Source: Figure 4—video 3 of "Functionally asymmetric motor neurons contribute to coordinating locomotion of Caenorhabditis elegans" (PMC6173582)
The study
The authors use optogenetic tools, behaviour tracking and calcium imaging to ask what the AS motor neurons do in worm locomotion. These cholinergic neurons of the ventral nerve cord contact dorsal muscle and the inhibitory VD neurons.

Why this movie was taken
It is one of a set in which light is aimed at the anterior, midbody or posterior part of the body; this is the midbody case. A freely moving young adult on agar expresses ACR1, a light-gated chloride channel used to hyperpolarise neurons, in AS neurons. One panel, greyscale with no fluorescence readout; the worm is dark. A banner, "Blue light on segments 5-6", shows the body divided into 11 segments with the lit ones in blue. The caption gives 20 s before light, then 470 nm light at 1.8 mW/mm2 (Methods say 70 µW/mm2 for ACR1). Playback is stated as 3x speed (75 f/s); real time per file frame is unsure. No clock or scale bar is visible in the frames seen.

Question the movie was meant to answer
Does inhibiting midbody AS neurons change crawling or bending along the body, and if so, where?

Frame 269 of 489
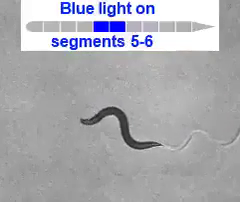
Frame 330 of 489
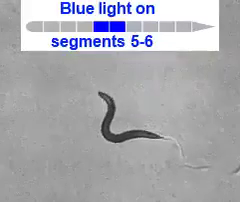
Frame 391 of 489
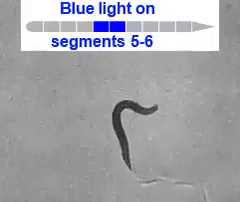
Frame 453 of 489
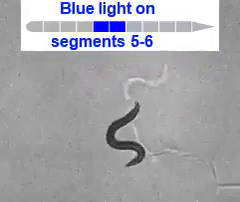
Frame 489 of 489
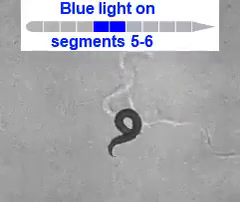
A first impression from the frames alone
A deep bend crosses the lit midbody headward undiminished, although forward bends had just faded there. Seen: a bend near the tail at 433 lies around the midbody at 447-453 and in the front at 461, still deep. The opposite bend follows it into the front by 475. The light banner stays on. In the preceding forward bout several bends faded at the same place (307, 321, 377). Inference: the need for midbody AS neurons may depend on direction, because A-type neurons can drive the backward rhythm. The reverse bends also start deeper, so the depth-threshold idea could explain this without any directional rule. These two explanations need separating.

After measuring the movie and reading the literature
Worm's full-depth backward bends probably followed lights-off
In the single reversal of this one worm, deep bends do cross its midbody almost undiminished, but by the study's stated 20-second light protocol the light had probably just gone off, so the movie cannot show that these neurons matter only for forward crawling.

Worms crawl by passing bends along the body: head to tail going forward, tail to head going backward. Here light was aimed at a midbody strip to silence AS motor neurons. The first reader saw forward bends die at the strip, then deep bends cross it in a reversal, and asked whether the neurons matter only for forward travel.

The decisive test, whether the light was on during the reversal, cannot be made directly: image brightness shows no step even at the known onset. There is one reversal in one worm.

The observation holds. The curvature map shows regular tailward waves in the dark, slow and patchy ones after the banner appears at frame 208, a pause at about 397-415, then headward waves from 416. Of eight isolated forward bends under the banner, five faded and three crossed; three of three reverse bends crossed, two nearly intact and one losing about a fifth. This does not depend on smoothing. The first reverse bend was no deeper than forward bends that failed, and among forward bends 7.3 crossed while 8.5 faded, so depth alone does not explain it.

That would favour a direction rule if the light were on. It probably was not. Methods state 20 s dark, 20 s light, 20 s dark, which puts light-off near frame 405-419. The reversal starts at 416-418, and the deep bend crosses the midbody about 3 s after even the latest estimate. The banner is weak evidence: it outlasts about 20 s in three of five optogenetic movies and always runs to the last frame. In both ACR1 movies that run past the predicted time, motion rises near it, though modestly in the coiled whole-cord worm. Group speeds stay low up to 40 s. Reverse waves moved at dark speed, 31 frames for 70% of the body, against 52-60 for forward bends that crossed in the light.

Against this, the clock is inferred, worms reverse spontaneously, and the figure's light bars measure 20-24 s. Off-target light is also possible.

The histamine movie, with all AS neurons inhibited and no light to mistime, shows deep bends moving in both senses, as does Fig 3. I could not verify head identity well enough to count directions. The paper plots no reversal under local light. Gao 2018 reports headward waves crossing a partly ablated midbody. A direction rule remains possible but untested by this clip.

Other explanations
A) Direction-dependent need for midbody AS neurons, light on: about 8%. For: 3 of 3 reverse bends crossed against 3 of 8 forward; one reverse bend of 8.2 passed while forward bends of 7.4-8.5 mostly faded. Against: light timing; one reversal in one worm; forward bends also cross; AS calcium is similar in both directions (Fig 5 text); with all AS inhibited by histamine, bends still travel in both senses.
B) Depth threshold, light on: about 8%. For: the deepest forward bend (10.2) crossed and two reverse bends were 11-12. Against: forward 7.3 crossed while 8.5 and 8.4 faded, and reverse 8.2 crossed; depth alone does not sort them.
C) Light on but off target during the reversal: about 10%. For: light invisible, fast motion, strong curvature. Against: a head/tail swap would move segments 5-6 only to 6-7 (inference).
D) Tracking error or splice: about 3%. Against: continuous tail motion 415-422, overlays fit, smoothing does not matter, duplicate frames spread through the file.

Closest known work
Nearest opened: PMC5780044 (passages; Gao 2018). Same: headward waves in a worm with midbody motor neurons perturbed; after ablation of a few midbody A neurons many tail-led waves still reached the head, while losing most uncoupled head and tail. Differs: A neurons, ablation, no acute AS inhibition. PMC6173582 (opened; source): same preparation and forward block; no reversal analysis under local light. Not opened, abstract only: PMC5780042 (forward rhythm arises in several regions), PMC7986531 (inhibition and backward undulation), PMC6536681 (anion channelrhodopsins in worms). Left as new: nothing established; only an untested idea about direction.

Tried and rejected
Brightness to find light position or light-off: no step at known onset either, uninformative. Body length and bend depth to date light-off in the ChR2 movie: no clear contraction or recovery, uninformative. Skeletons during self-contact rejected. Depth threshold as a complete rule: contradicted by overlap. Histamine movie as a light-free test of direction: waves in both senses, but head identity across the splice and coils is unverified, so no forward/backward count was made. Dorsal/ventral assignment not attempted; vulva not resolved.

